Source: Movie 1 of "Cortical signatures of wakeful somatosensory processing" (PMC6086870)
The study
The authors image voltage through the thinned skull over both cortical hemispheres of head-fixed mice, and compare how whisker input is processed in lightly anaesthetised-to-sedated ("wakening") and fully awake animals.

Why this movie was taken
It is the pixel-level map for the wakening condition (after a pentobarbital bolus); the awake condition is a separate movie. CaMK2A-tTA;tetO-chiVSFP mice express the voltage indicator chiVSFP in cortical pyramidal neurons. Whiskers on one side get a 20 ms air puff. The movie is a grand average (13 datasets, 5 mice) aligned to the Allen atlas; right-puff trials were mirrored, so all count as left puffs, as the inset arrow suggests. The two outlined shapes are the hemispheres, nose up; the right one should be contralateral. Colour is the acceptor/donor ratio change from baseline, -0.15% (blue) to 0.15% (red); increase means depolarisation, decrease hyperpolarisation. The corner square is not explained; it may mark the stimulus. Frames are about 6.7 ms apart, printed clock -61.54 to 664.4 ms, apparently relative to the puff. No length scale bar.

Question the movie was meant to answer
Does cortical voltage change after a whisker puff in the wakening state, and if so where, when and in which direction in each hemisphere?

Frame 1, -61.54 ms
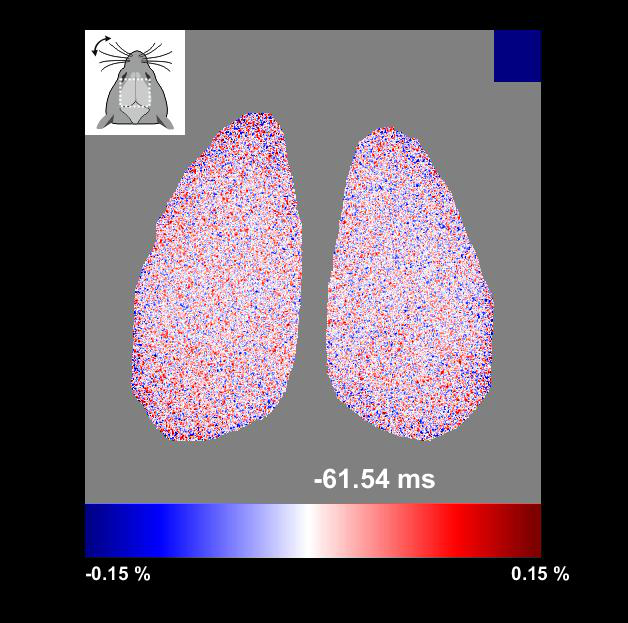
The cortical pyramidal neurons of both hemispheres are at their pre-puff baseline, about 60 ms before the whiskers are expected to move. These cells carry chiVSFP in their membranes, so its acceptor/donor ratio reports population membrane potential, probably weighted toward dendrites and cells in the upper layers, including subthreshold synaptic input.

In rodents, whisker deflection excites trigeminal afferents, which relay through the brainstem, cross the midline and reach the thalamus, mainly VPM. Thalamic axons then depolarise contralateral barrel cortex within roughly 10 ms. From there, excitation can spread to whisker motor cortex and, through the corpus callosum, to the opposite hemisphere, while recruited inhibitory interneurons curtail it. The left-sided puff should therefore engage the right hemisphere first. The experiment asks how far this sequence runs, and whether hyperpolarisation follows, while pentobarbital, which strengthens GABA-A inhibition, is wearing off.

For now, neither hemisphere shows a coherent active area: small positive and negative values intermingle from frontal to posterior cortex, with no patch over the barrel field. The faint positive bias on the left is too diffuse to read as a response. The cortex need not be silent; spontaneous slow waves, common under sedation, would largely cancel in this average because they are not locked to the puff.

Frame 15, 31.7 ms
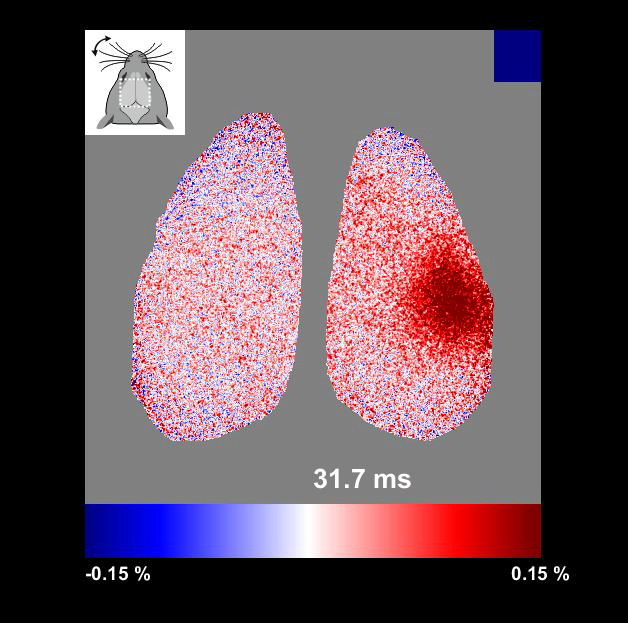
The pyramidal neurons of the right barrel cortex are now strongly depolarised, as expected for contralateral input from the left whiskers. The area was at baseline at about 18 ms; at 25 ms a small focus of about 0.05% appears in the right barrel field alone, with the rest of both hemispheres still silent, and one frame later the chiVSFP ratio there is near the top of the scale and fades gradually into surrounding cortex. Onset between 18 and 25 ms is later than the typical 10 ms thalamic arrival. Air travel from the puffer probably adds most of the delay, because related chimeric voltage indicators have a fast rising component of about 2 ms in cultured cells [PMC4179510].

Such steep growth suggests synchronous thalamocortical drive amplified by recurrent excitation between pyramidal cells. Weaker depolarisation already extends medially and forward, with a faint patch in frontomedial cortex that fits S1 projections to whisker motor cortex. Residual pentobarbital evidently does not block this relay.

The left hemisphere shows only a slight, diffuse positive shift without a barrel-field focus, one frame after the right focus began. It could be early callosal input, but a global signal fluctuation is also possible. No coherent hyperpolarisation is evident yet.

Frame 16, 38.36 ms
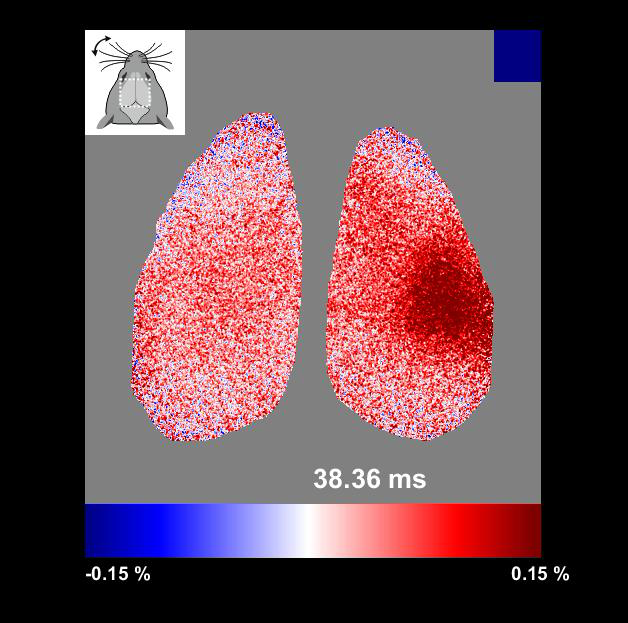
Excitation is now spreading out of the right barrel cortex and into the wider network of both hemispheres. Within one 6.7 ms frame, the strongly depolarised territory widens medially and forward, and the frontomedial patch strengthens. That patch was already faintly visible while the barrel focus was still compact, which favours direct S1 axons to whisker motor cortex, alongside local spread through horizontal pyramidal-cell connections. The barrel focus sits at the top of the scale, so its true peak cannot be followed here.

The left hemisphere has also depolarised, weaker and later than the right, across its central territory, with its frontal tip and anterolateral edge least affected. This growth makes my earlier alternative of a chance global fluctuation less likely. Callosal input fits the delay, but the lack of a sharp barrel focus suggests broad subthreshold excitation, and diffuse thalamic input could contribute. The right posterior cortex also shifts positive, though weakly. Hyperpolarisation has not yet emerged as a coherent area.

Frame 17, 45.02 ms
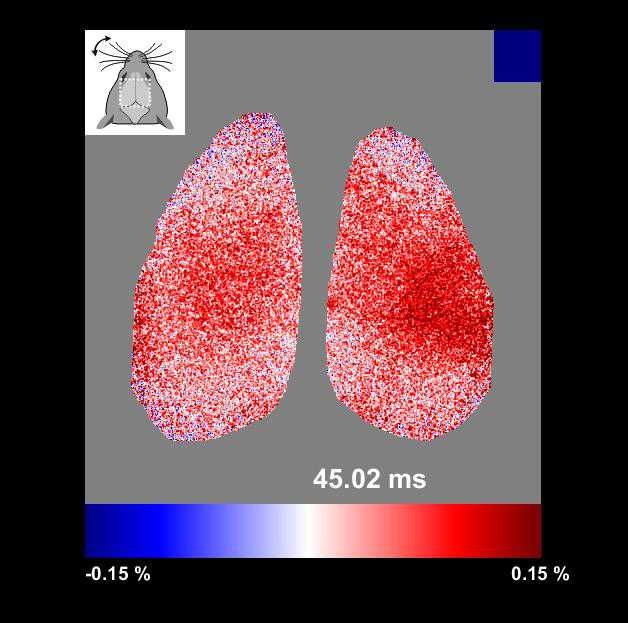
The right barrel cortex is already repolarising while the left hemisphere continues to depolarise. Within 6.7 ms, the right focus falls from near-uniform saturation to a patchier, weaker signal, though its pyramidal neurons remain well above baseline and the surrounding lateral and frontomedial cortex stays depolarised. The initial synchronous thalamic volley is probably waning as synapses depress and fast interneurons, likely parvalbumin cells, inhibit the pyramidal neurons; the indicator cannot separate these causes. Nothing coherent has dropped below baseline, so this is loss of depolarisation, not net hyperpolarisation.

The left response strengthens over central cortex, with a further rise along the posterolateral edge. Because the hemispheres now change in opposite directions, a shared signal fluctuation is an unlikely explanation. Delayed callosal excitation still fits, but the left maximum lies more medially than a mirror image of the right barrel focus, so spread through other cortical areas or bilateral thalamic input may contribute. Both frontal tips and posterior cortex remain only weakly engaged.

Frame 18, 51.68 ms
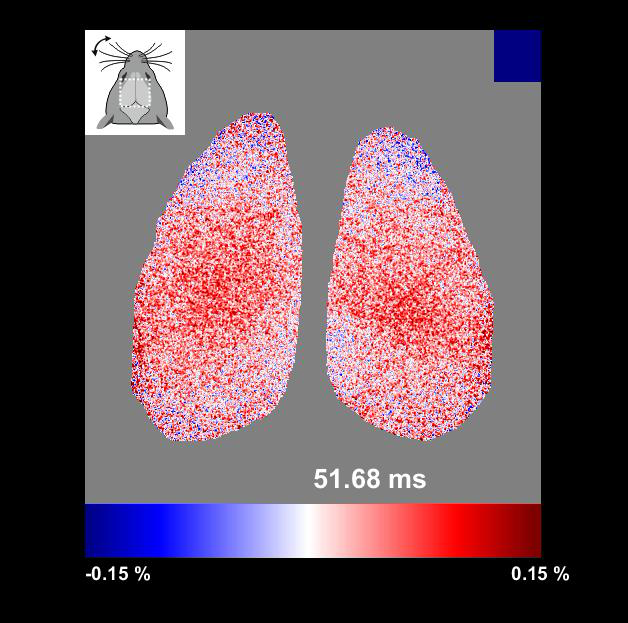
The right barrel cortex is losing its depolarisation quickly, and the response is becoming nearly symmetric between hemispheres. In one 6.7 ms frame, the barrel field drops from about 0.10% to about 0.04%. Such a rapid fall probably needs active inhibition as well as a fading thalamic volley, with residual pentobarbital perhaps strengthening GABA-A currents; related chimeric indicators switch off over roughly 15-25 ms in cultured cells [PMC4179510], so the ratio is unlikely to exaggerate the speed. The right frontomedial patch collapses with it, as expected if whisker motor cortex depends on S1 drive.

The strongest remaining right activity lies medial to the earlier barrel focus, at roughly the mirror position of the left maximum. This suggests that a more medial, bilaterally coupled area stays depolarised longer, perhaps medial somatosensory or parietal cortex, though stronger inhibition within the barrel field could leave the same pattern.

The left hemisphere has passed its peak too, losing about a quarter of its central signal and about half of its motor and frontal signal in this one frame. Because the right falls faster, somatosensory and frontal cortex are now slightly more depolarised on the left. Anterior right frontal cortex already dips just below baseline, which hints at hyperpolarisation but remains close to noise.

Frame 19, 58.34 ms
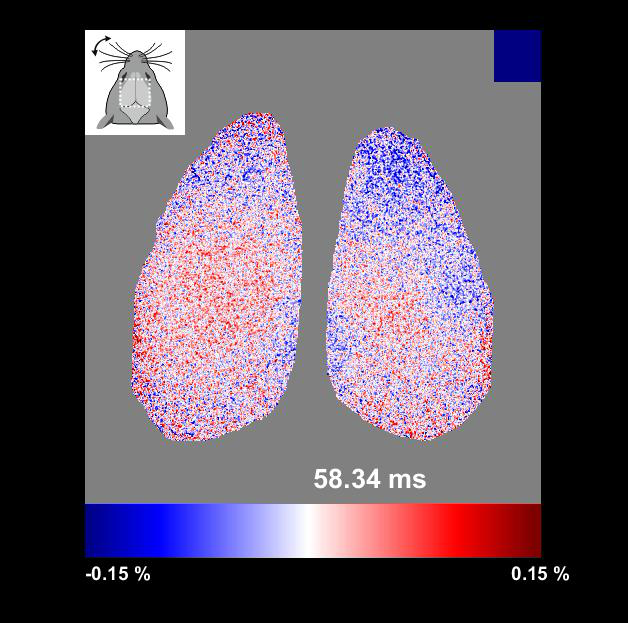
Parts of the cortex are now passing from depolarisation into net hyperpolarisation, first in the right hemisphere. Right frontal cortex falls clearly below baseline, as does a lateral area at or just in front of the earlier barrel focus. The small frontal negativities I called close to noise therefore look like the start of this phase.

In the lateral area, recruited interneurons probably overshoot the fading thalamic drive, and residual pentobarbital may prolong their GABA-A currents. Anterior frontal cortex, now the most negative part, was only weakly excited, so feedforward inhibition or loss of ongoing excitatory input (disfacilitation) may matter more there. Because nearly all areas moved downward together within 6.7 ms, a widespread withdrawal of excitation, or a shared signal shift, may contribute.

The left hemisphere keeps a broader, weak central depolarisation, consistent with its later onset, while its anterior cortex begins to go negative. On the right, only a faint medial remnant persists. Posteromedial margins on both sides, probably retrosplenial cortex, also dip slightly, whereas the posterolateral edges remain positive.

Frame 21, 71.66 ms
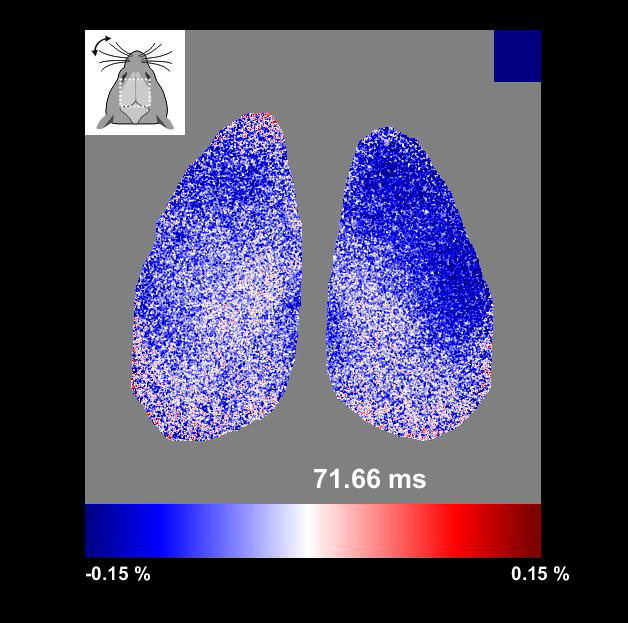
Net hyperpolarisation now dominates both hemispheres, and it is deepest on the right, where excitation came first. Over 13 ms the right lateral area falls in successive steps to near the bottom of the scale, spreads backward over what is probably the barrel field, and joins frontal cortex in a continuous band. The left follows more weakly, mainly in frontal and lateral cortex, and its central depolarisation is gone.

In barrel cortex, interneuron-driven GABA-A inhibition fits this speed; slower GABA-B currents could begin to add to it. Frontal cortex falls about as deeply although the puff excited it much less than barrel cortex, so depth does not simply follow prior depolarisation. Disfacilitation, perhaps a puff-triggered switch of the sedated network into a Down-like state, could do this, but so could inhibition sent forward from whisker areas: in trained awake mice, whisker deflection transiently suppresses orofacial sensorimotor cortex [PMC8285666]. The average can neither show single-trial states nor separate these.

The medial areas that stayed depolarised longest, and posterior cortex, are closest to baseline. This uneven pattern argues against a purely shared signal shift, and a vascular response would normally be slower.

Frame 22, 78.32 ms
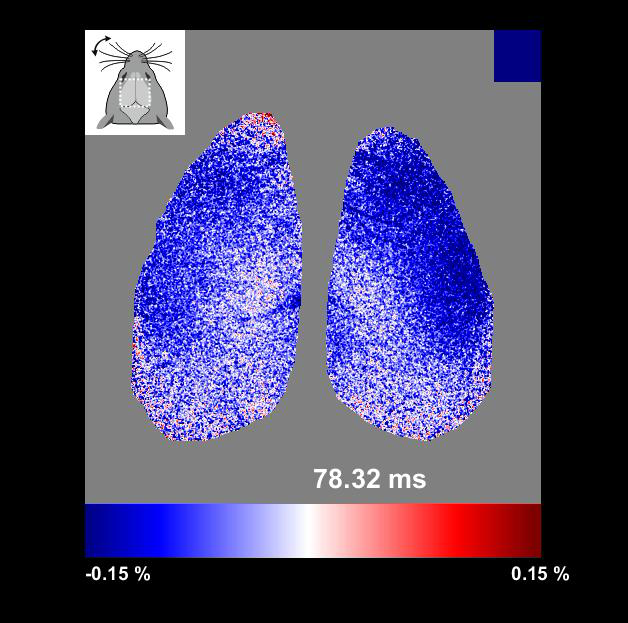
The hyperpolarisation is still deepening and widening, but less steeply than in the preceding frames. On the right, the negative band extends farther backward and medially from the presumed barrel field. Its lateral core is close to the bottom of the scale, so further deepening there could be partly hidden. The left hemisphere grows more negative in lateral and frontal cortex, and its lateral area now roughly mirrors the right one, though more weakly.

The left lateral area had no sharp depolarising focus of its own, so its hyperpolarisation probably does not simply follow a strong local response. Callosal axons recruiting local interneurons could produce it, as could the shared loss of excitatory drive suggested earlier; the map cannot separate them. The slower progression fits fast inhibition giving way to GABA-B currents or sustained disfacilitation, but this is a guess.

Medial parietal or somatosensory cortex and posterior cortex remain nearest baseline on both sides, so the regional pattern persists.

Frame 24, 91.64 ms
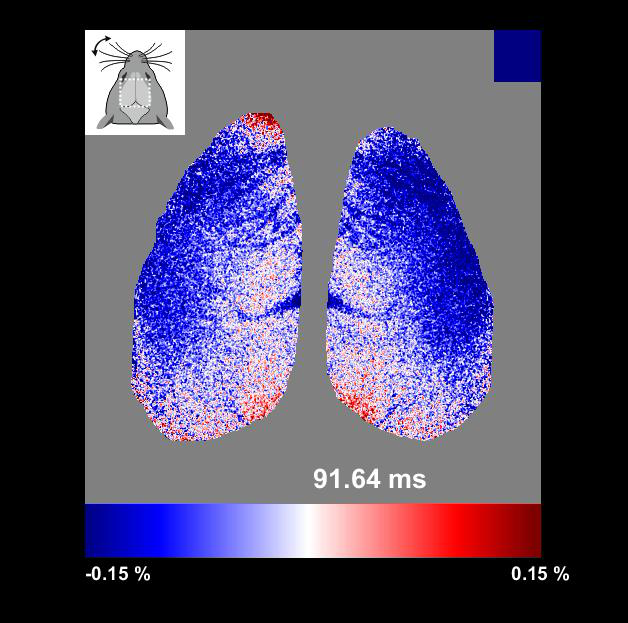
The cortex is splitting into two zones: lateral and frontolateral pyramidal neurons stay hyperpolarised, while medial and posterior cortex begins to recover. The right lateral band is at its deepest, near the bottom of the scale, and has stopped falling, while the left one deepens a little more, so inhibition or disfacilitation still holds sensorimotor cortex. Medial parietal or somatosensory cortex rises on both sides but as a whole is still below baseline, reaching it only in a small patch near the midline. Both posteromedial corners, probably retrosplenial or medial visual cortex, do turn positive over two successive frames. Late excitation reaching these areas through cortical or thalamic loops could explain this.

I would be cautious, because narrow, sharply negative branches meeting the midline look like surface veins, which suggests that tissue movement or blood signal now contaminates the ratio; mirroring of right-puff trials could make them symmetric. The strongly positive left frontal tip may share that origin. My earlier argument against a non-neural contribution was therefore too strong, although the broad, asymmetric lateral hyperpolarisation developed before the branches became prominent and does not follow them.

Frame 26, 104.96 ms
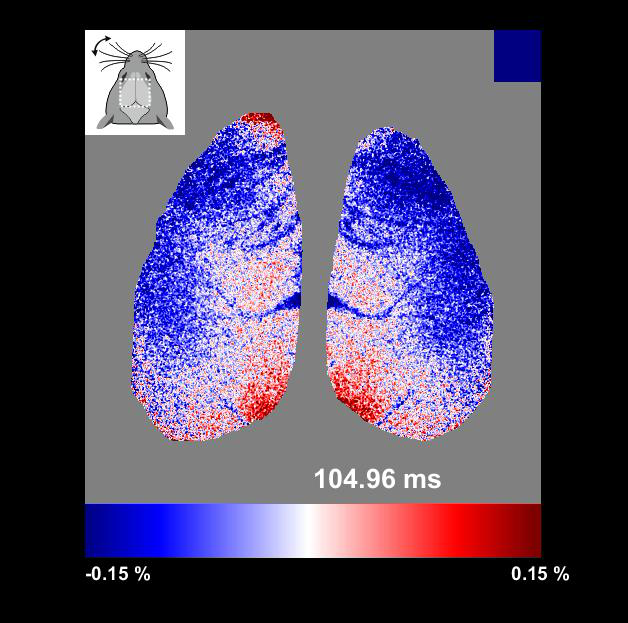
The hyperpolarisation is starting to release sensorimotor cortex, while posteromedial cortex on both sides moves further above baseline. On the right, pyramidal neurons in the lateral band are still well below baseline, but the signal becomes patchier over the presumed barrel field and the band retreats from its medial and posterior edges. The left lateral area weakens too, whereas frontolateral cortex stays most negative on both sides. Fading inhibition or returning background synaptic drive could produce this gradual recovery, much slower than the initial fall.

The posteromedial rise, probably in retrosplenial or medial visual cortex, grows steadily over two frames and spreads forward, so it is not flicker. Late excitation through medial cortical or thalamic loops could explain it, as could rebound. Its near symmetry after a one-sided puff fits bilateral circuits, but also movement or blood signal: the vein-like branches sharpen at the same time, and one borders the right patch. I would therefore not call it depolarisation with confidence.

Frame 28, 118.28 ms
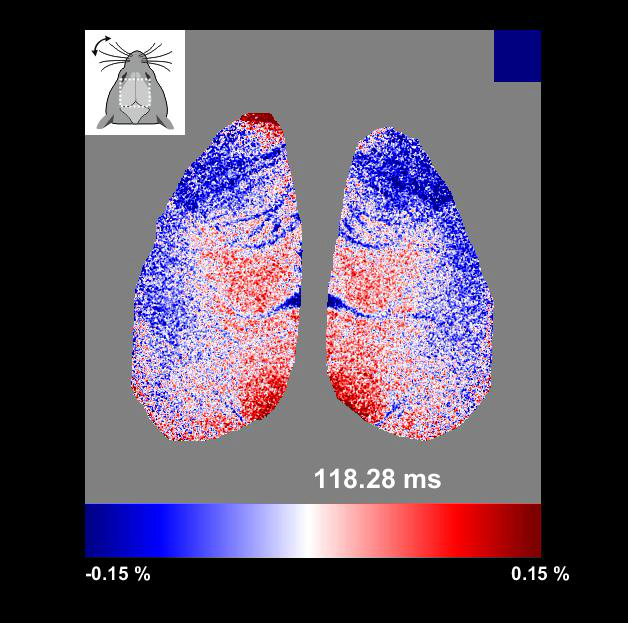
The cortex is coming out of hyperpolarisation from its medial side outward, and medial cortex on both sides is now moving above baseline. Over two successive frames, the pyramidal neurons of the right barrel field roughly halve their remaining hyperpolarisation, to about -0.045%, leaving a narrower, patchier negative strip along the lateral edge. The left is by now at a similar level, while frontolateral cortex lags on both sides, deepest on the right. The release is speeding up but is still slower than the initial fall, which fits inhibition decaying or synaptic drive returning gradually rather than a new synchronous volley.

The medial parietal or somatosensory area that held its first depolarisation longest turns positive in both hemispheres, joining the growing posteromedial signal. Returning synaptic drive could do this, perhaps as the network re-enters an Up-like state, helped by thalamic rebound firing after inhibition; that is a guess. Because nearly all areas rise together and almost symmetrically, a slow movement or blood signal may contribute. The vein-like branches remain strongly negative, so this contamination persists.

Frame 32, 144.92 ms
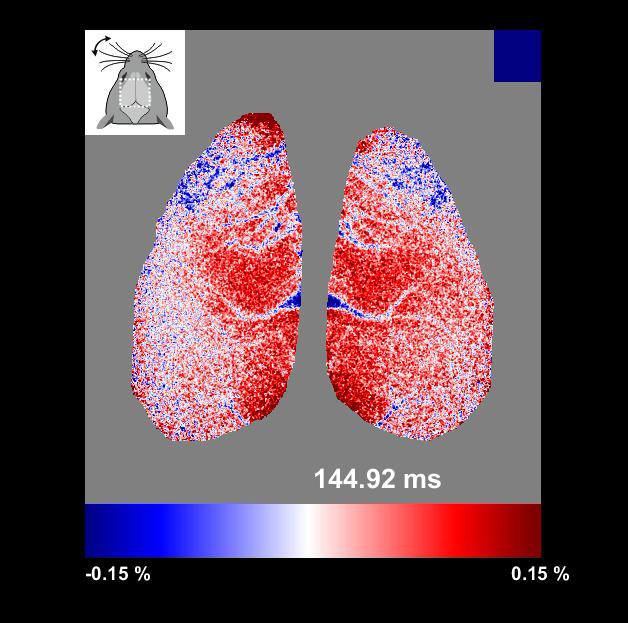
The cortex has moved from releasing its hyperpolarisation into a second, much broader depolarisation of both hemispheres. Medial parietal or somatosensory and posteromedial cortex lead, climbing in each successive frame. Pyramidal neurons over the presumed right barrel field reach about baseline near 131 ms, then become weakly positive; the left lateral area stays near baseline, and frontolateral cortex on both sides is the last to remain negative, in shrinking patches.

Right lateral cortex was the more deeply hyperpolarised, yet it now recovers further than the left. This lateralised rebound fits thalamic neurons firing as inhibition lifts, or a synchronised return of recurrent excitation, an Up-like state, after the earlier silence. Neither can be identified from an average.

The asymmetry weakens my suggestion that a symmetric artefact drives this rise, at least laterally. Medially, where the hemispheres match and vein-like branches persist, movement or blood signal may still inflate it. Unlike the first response, this phase has no barrel-field focus, so it probably reflects network state more than whisker location.

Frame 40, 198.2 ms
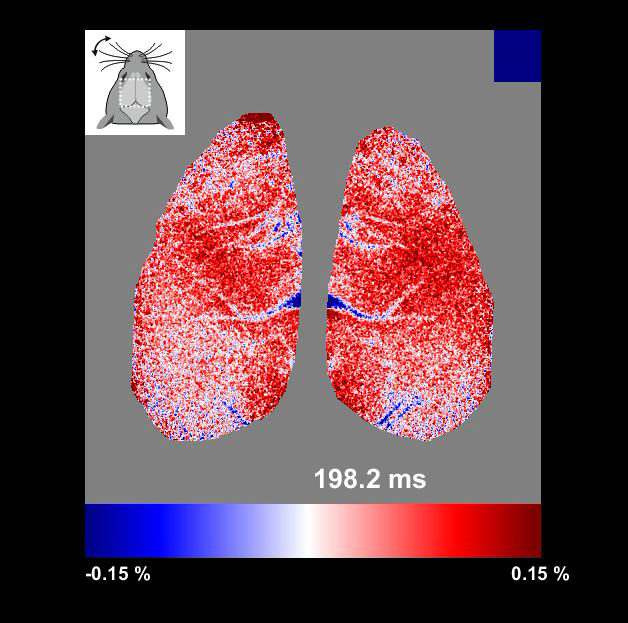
The second depolarisation is shifting from medial cortex into the sensorimotor areas that were most hyperpolarised, and it is strongest on the right. Over about 50 ms the pyramidal neurons of right lateral somatosensory cortex, around or just in front of the presumed barrel field, climb gradually to become the broad maximum of that hemisphere. The left follows later and more weakly at a roughly mirrored site. Frontolateral cortex loses its last coherent hyperpolarisation.

Build-up this slow, against about 13 ms for the first response, suggests recurrent corticothalamic excitation recruiting cells as inhibition lifts, rather than a new synchronous sensory volley; thalamic rebound or whisker movement feeding back could also contribute.

My statement that this phase reflects network state more than whisker location was too strong, since a right lateral bias has emerged. Posteromedial cortex meanwhile fades from its peak and posterolateral cortex stays weak, so a uniform signal shift cannot explain the pattern, although the vein-like branches persist.

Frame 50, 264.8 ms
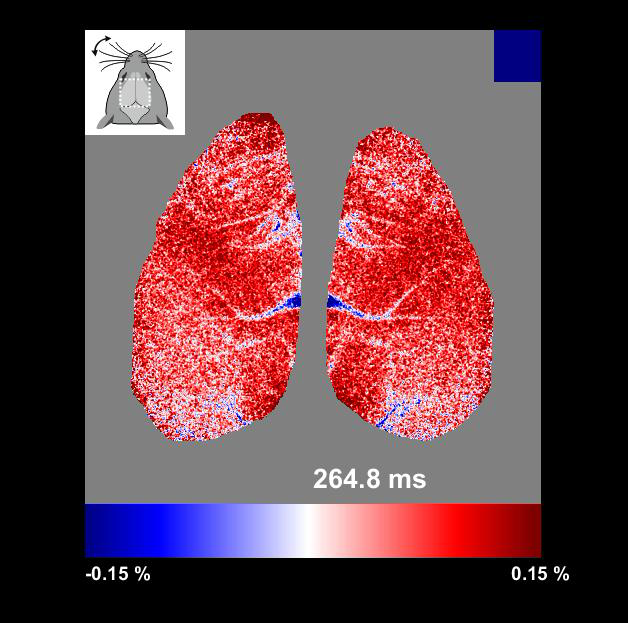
The second depolarisation is becoming bilateral, though not equally in all areas. Over about 67 ms, the pyramidal neurons of left anterior and medial somatosensory cortex climb until they match the right at about 0.1%. The left barrel field does not: it gains most of its rise by about 225 ms and then levels off near 0.065%, while the right barrel field peaks at about 0.097% near 232 ms and eases to about 0.086%. Frontal and frontolateral cortex, already positive on both sides, become more so. The right bias I stressed is thus partly a matter of which hemisphere rises first, but over the barrel field it persists, so whisker side still matters.

The left catching up, without a focal start, fits recurrent corticothalamic activity and callosal coupling drawing both hemispheres into a shared depolarised, Up-like state. Arousal or whisker movement after the puff could do the same.

Posteromedial cortex dips near 218 ms, then strengthens again on both sides, so its earlier fading was not a lasting decline. Rhythmic cortical activity is possible, as is residual blood or movement signal beside the persistent vein-like branches. Heartbeats not phase-locked to the puff should largely average out, as in similar recordings [PMC11209646]. Posterolateral visual cortex rises only modestly, so the response remains regional.

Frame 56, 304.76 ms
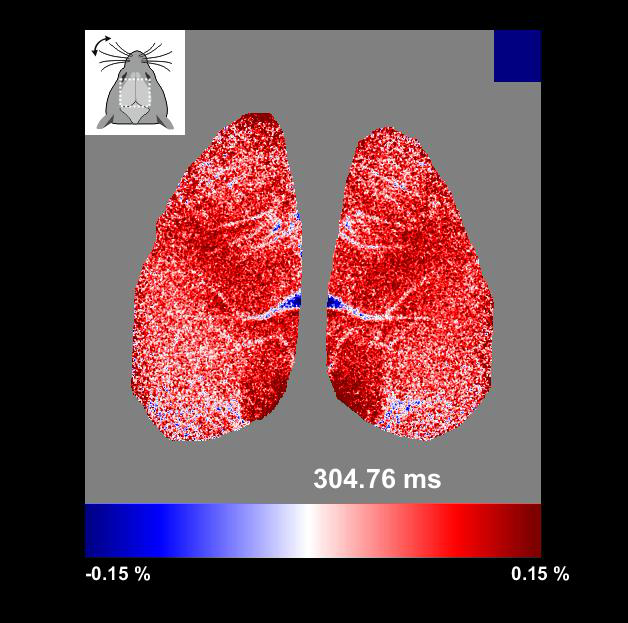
The pyramidal neurons of anterior and medial somatosensory cortex have settled into a sustained depolarised plateau in both hemispheres, at about 0.1%. Over 40 ms they change little beyond frame-to-frame flicker, with a shallow maximum near 298 ms, while medial parietal cortex edges up slightly. The barrel field is already easing a little on the right and stays lower on the left. Reaching a plateau instead of peaking and collapsing, as the first response did near 45 ms, fits excitation and inhibition in balance within a persistent Up-like state; prolonged arousal or whisker movement would also fit.

Posterior cortex keeps rising. Posteromedial cortex, probably retrosplenial or medial visual, continues the climb it began after about 220 ms and nears the top of the scale, and visual cortex beside it rises as well, so selective recruitment of the posteromedial area is not needed. Its lateral border is unusually straight and abrupt on both sides, and the step across it has stayed at about 0.06-0.09% since roughly 105 ms while the cortex around it swung from hyperpolarised to depolarised. An areal boundary could be that sharp, but so steady an offset also fits blood or movement signal or differing imaging fields in the average, so I would not take its full amplitude as voltage.

